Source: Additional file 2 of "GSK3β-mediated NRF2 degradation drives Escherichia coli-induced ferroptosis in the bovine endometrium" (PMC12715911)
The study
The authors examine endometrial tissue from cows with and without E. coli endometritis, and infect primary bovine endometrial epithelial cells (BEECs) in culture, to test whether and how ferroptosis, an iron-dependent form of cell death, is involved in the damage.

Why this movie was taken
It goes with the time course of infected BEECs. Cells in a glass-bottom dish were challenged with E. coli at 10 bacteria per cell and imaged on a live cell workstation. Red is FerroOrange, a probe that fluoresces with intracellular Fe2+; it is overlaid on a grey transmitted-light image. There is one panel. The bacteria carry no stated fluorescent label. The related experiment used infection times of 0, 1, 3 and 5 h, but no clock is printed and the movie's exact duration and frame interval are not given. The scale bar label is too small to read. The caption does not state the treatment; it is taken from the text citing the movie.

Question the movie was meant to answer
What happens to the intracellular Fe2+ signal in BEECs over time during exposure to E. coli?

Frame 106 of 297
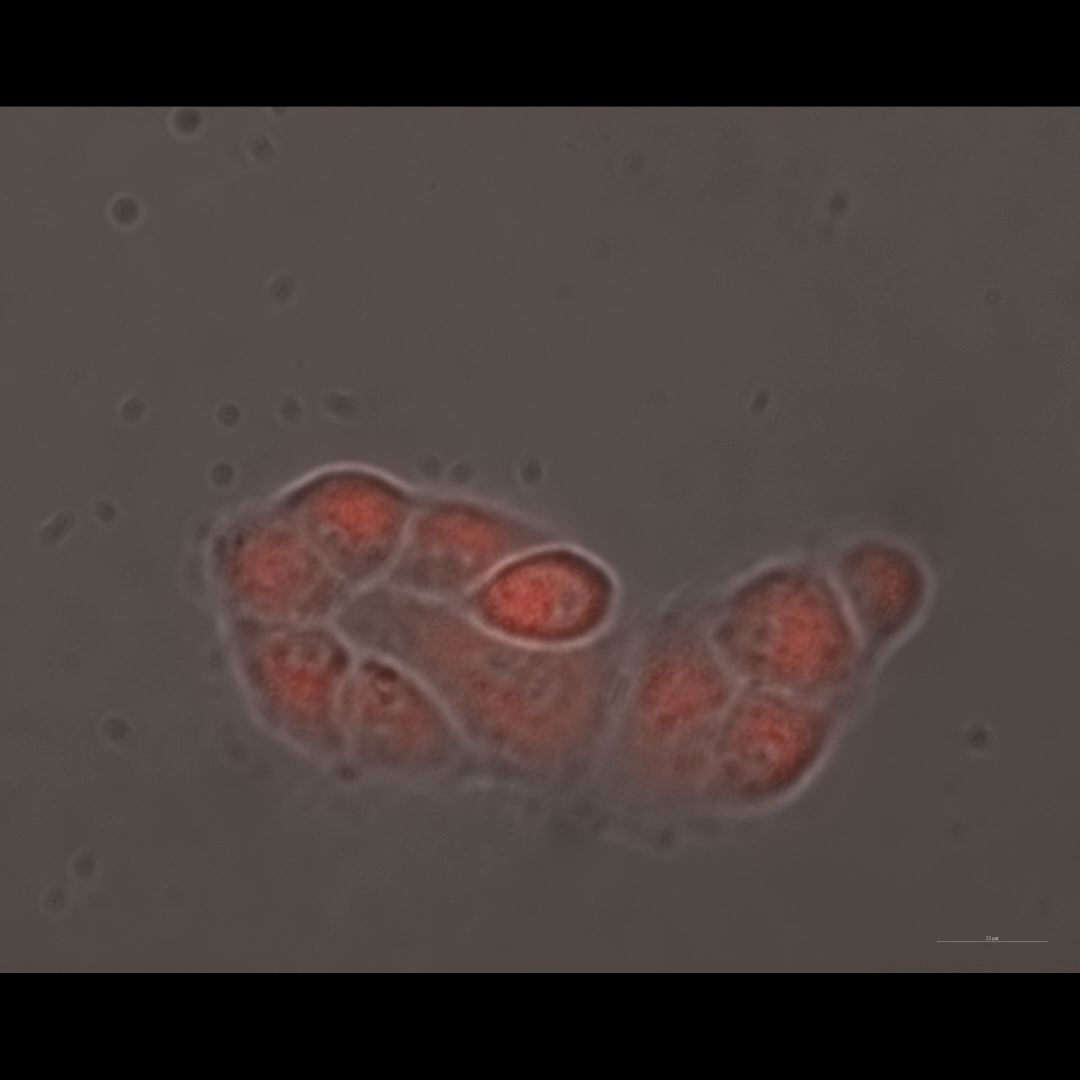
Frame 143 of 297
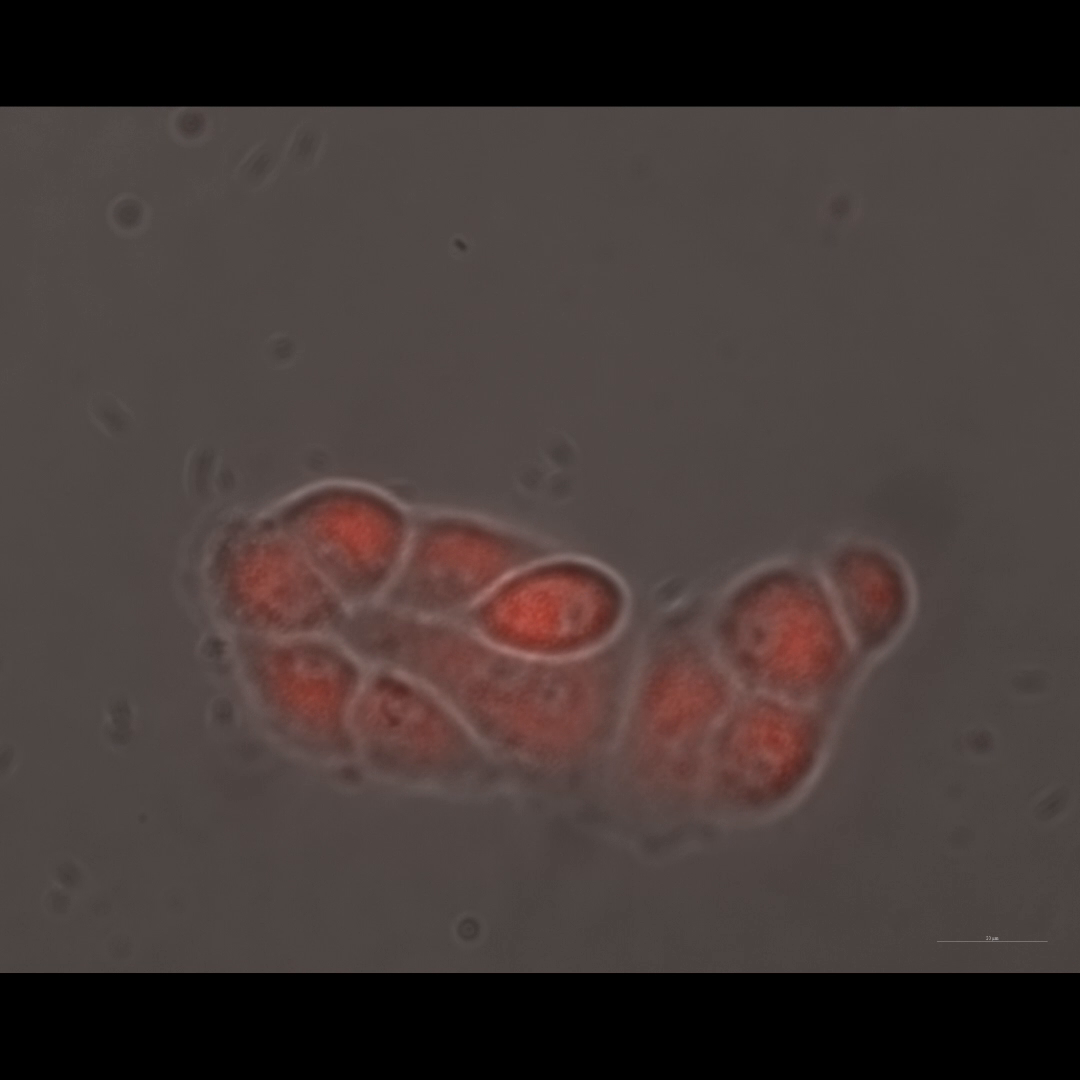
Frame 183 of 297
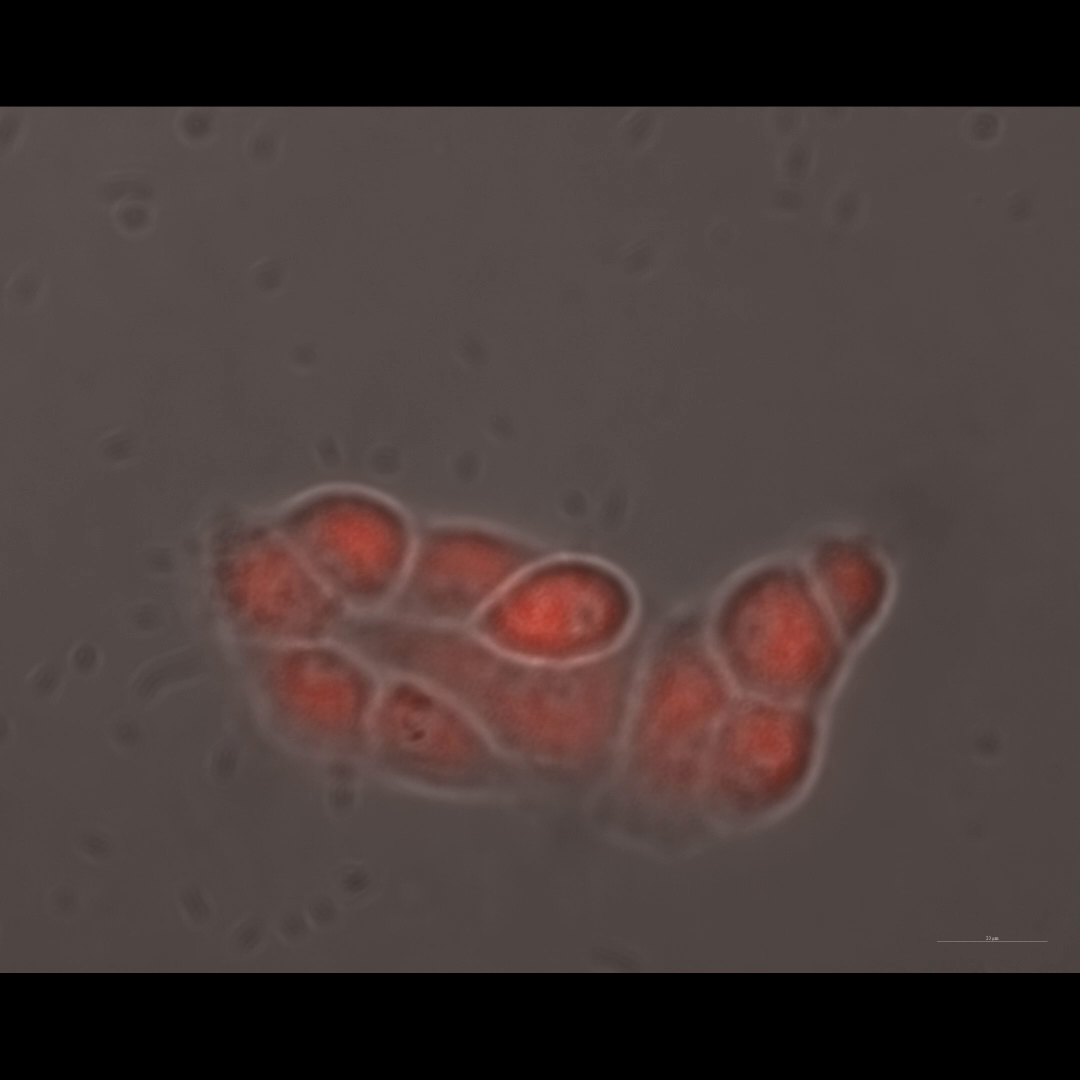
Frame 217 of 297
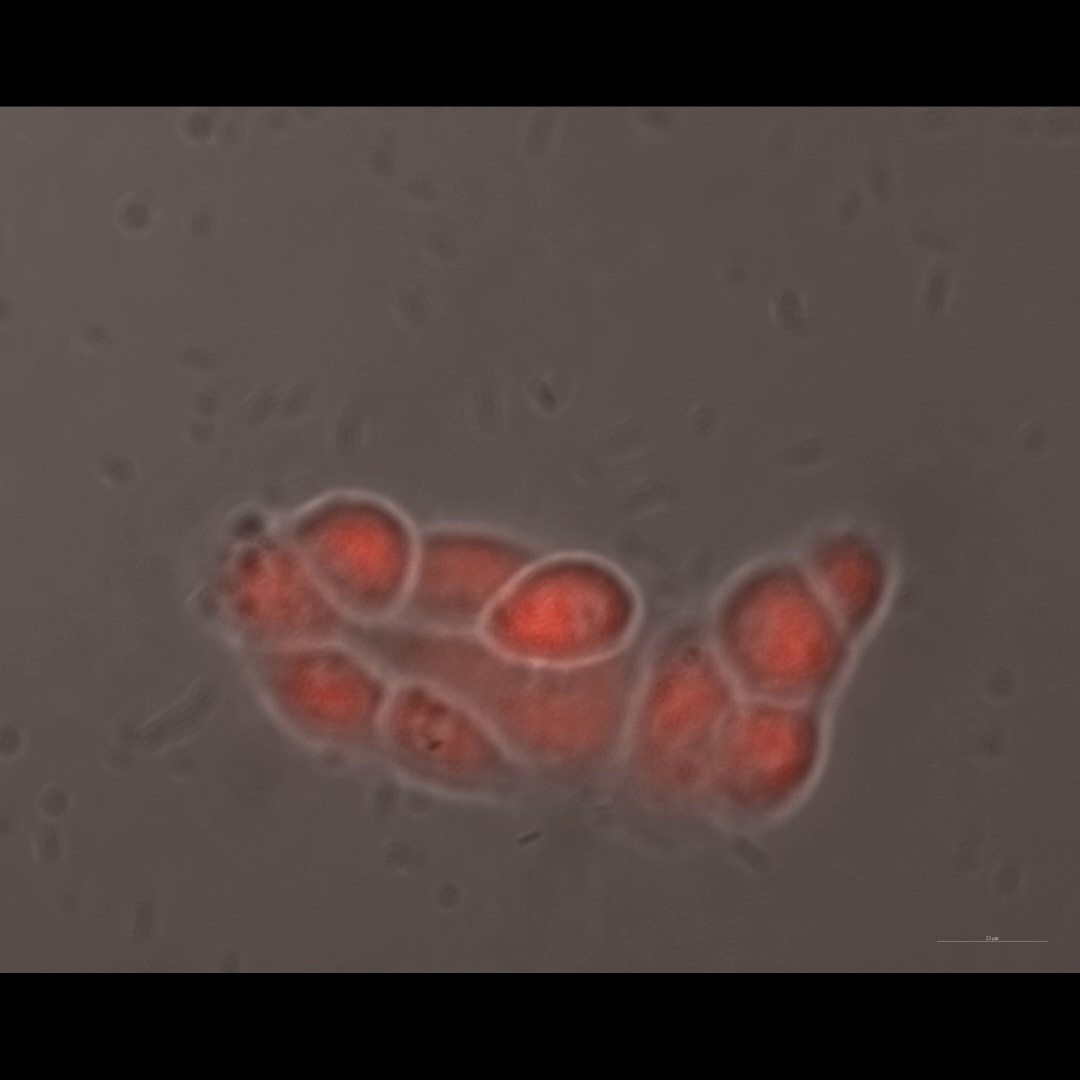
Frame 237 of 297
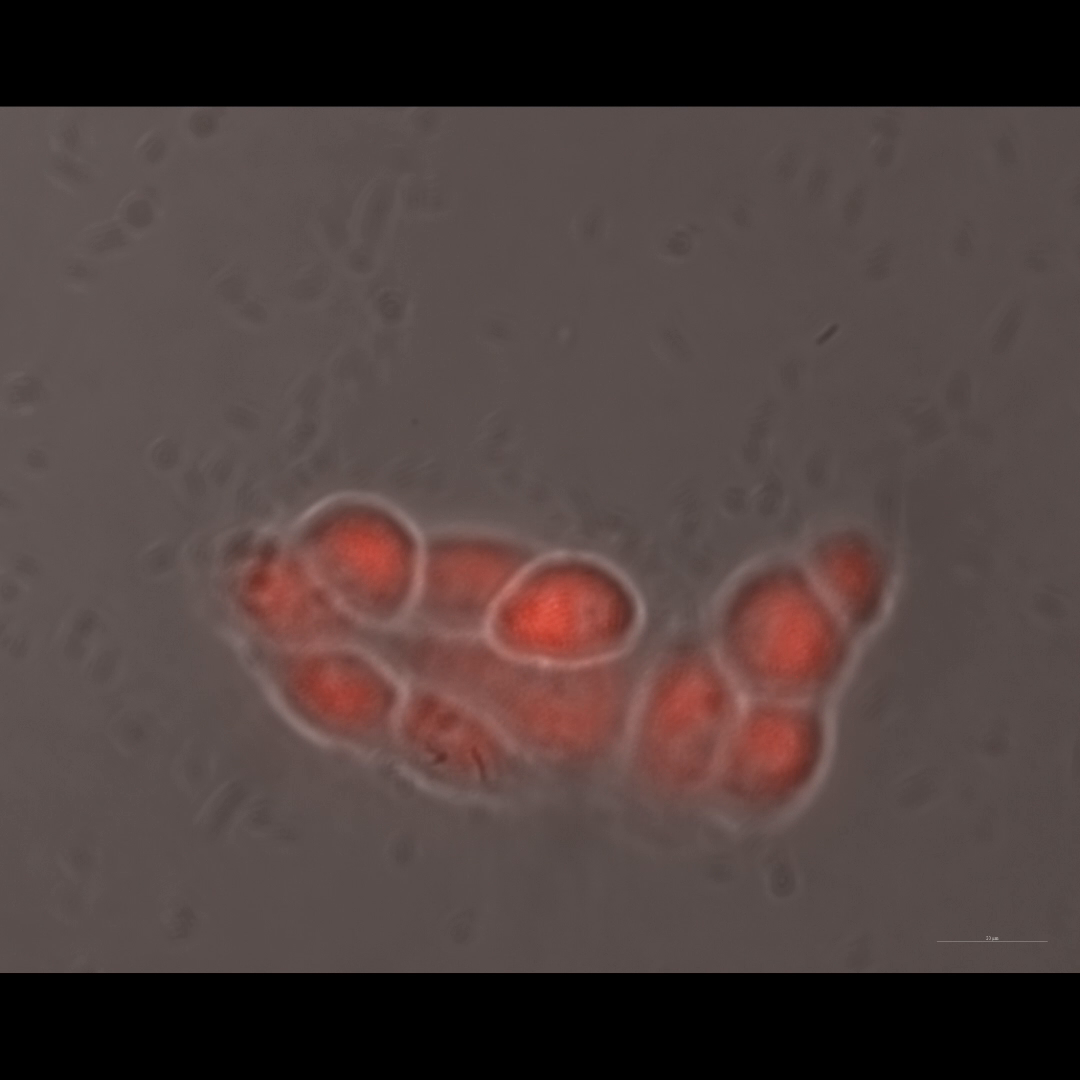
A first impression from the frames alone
One cell carries a persistent dark body for most of the movie, gains more, and is the cell whose free margin later becomes knobby. Seen: a dark angular figure lies in this cell from about frames 76-101 and stays with it while the cell slides inward. More dark bodies lie over the cell from about frame 201, a rod lies over it at frame 237, and its outer margin is crowded with knobs by frames 277-285. Nearby rounded cells have shifting rods beside them but stay clean and smooth-edged. Inference: this cell may retain E. coli on or in it, so damage could depend on which cell is colonised and not only on bacterial number in the medium. The cell shows no matching Fe2+ surge, which would separate local surface damage from the shared iron response. The first dark figure could instead be a nucleolus or granule.

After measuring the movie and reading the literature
One infected cell keeps a dark body
One cow uterus-lining cell holds dark bodies for hours and ends up lumpy, but what they are cannot be told from this movie, and another cell looks lumpy earlier with only short-lived bodies.

First, what could not be tested: no label marks the bacteria, there is no z-stack and no uninfected movie, so neither the identity of the dark bodies nor a cause of surface damage can be established. This is one cell in one movie.

The dark bodies are real. After removing repeated frames there are 62 images, about 6 min apart by inference from Fig 2A. In the target, a dark cap starts as a dot at frame 19, enlarges until about frame 76 and stays near 6.8 by 2.4 um until frame 192 while sliding with the cell; it then resolves into two bodies. Measured the same way, the target has a dark body in 56 of 62 images, against 1 to 24 in five other cells. A second, smaller body starts in the bright nuclear ring near frame 105 and drifts outward until about frame 249. Clear rods over the cell last one image each.

Is the cap bacterial? Its area exceeds 45 of 45 free dark objects, it appears within the first half hour, and it does not grow for about 2.5 h. These favour a host granule, vacuole or shaded fold. Two of my checks weaken that reading: 9 of 45 free objects are as wide as the cap, and the medium held few bacteria during much of its constant phase. The smaller body could be a bacterium or nuclear material.

Does the retained body mark the damaged cell? By eye, 2 of about 11 cells become clearly lumpy, and the other one, at the far left, does so earlier. That cell shows bodies in 16 of 62 images and never for more than 3 running. A lasting body is therefore not needed for a lumpy edge, though frequent brief contact with bacteria could still matter. Roughness itself was not measured.

The target shows no sudden Fe2+ surge. Its signal rises slowest of six cells early, but third fastest late. The signal is an 8-bit overlay, so this is only relative.

The paper uses the movie for the pooled Fe2+ rise; none of the passages, figures or supplements examined discusses bacteria on single cells. Invasion of bovine endometrial cells by E. coli is established, with bacteria visible at 4 h but not 1 h and cell survival unaffected (PMC2820550). Uneven colonisation of neighbouring cells is known in kidney cells (PMC10117878).

Verdict: a persistent structure in one cell, more likely host than bacterial; the proposed link between colonisation and damage is unproven and has a counterexample in the same movie.

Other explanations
1. Body A is one or more stuck or internal E. coli (about 20%). For: persistence, darkness, moves with the cell, splits in two. Against: area larger than 45 of 45 free objects, dot already at about 20 min, no growth for about 2.5 h. PMC2820550 saw cytoplasmic bacteria at 4 h, not 1 h.
2. Body A is a focus or halo effect (about 20%). For: cells thicken and rims darken. Against: not matched in the other five cells measured in the same images.
3. Body B is one retained bacterium (about 35%). For: width near that of elongated free rods, changes angle, leaves the nuclear ring. Against: shorter than most of them, no clear division, starts where a nucleolus would lie.
4. Body B is nuclear or nucleolar material (about 45%). For: continuous with a Y-shaped figure in the bright ring. Against: outward drift.
5. Retention causes the lumpy edge (about 8%). Against: the far-left cell is lumpy earlier without a lasting body; one cell cannot show cause.

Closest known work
PMC2820550 (passages opened) is nearest: bovine uterine E. coli at MOI 10 adhere to and invade primary bovine endometrial epithelial cells, visible in cytoplasm at 4 h but not 1 h, cell survival not affected. Same host cell type and dose; no live tracking of one cell.
PMC10117878 (opened): live uropathogenic E. coli on kidney cells, colonisation uneven between cells. Labelled bacteria, other tissue, flow.
PMC12415474 (opened): gentamicin assay of adhesion and invasion in bovine endometrial cells at 6 h, bulk.
PMC12407437 (opened): internal E. coli dividing live in bladder cells.
PMC11261827 (abstract only): macrophages sorted by E. coli load.
Left as new: only a description of one unlabelled cell with lasting dark bodies.

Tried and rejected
The deciding tests (fluorescent bacteria, inside/outside stain, z-stack, uninfected control, many cells) cannot be run here. My first width argument used only 18 elongated free rods (median 6.1 px); redone on all shapes at the same threshold it fails, since 9 of 45 are at least 12 px wide, so I withdraw it. My first statement that the target gains Fe2+ more slowly than its neighbours holds only for images 9-48. The first count of dark objects in the medium was confounded by fixed debris or background (48 at image 1); replaced by moving objects only. One measurement run gave no output, redone in a check. Red minus green maps did not place the bodies in the nucleus. Dark area % includes rim shade.

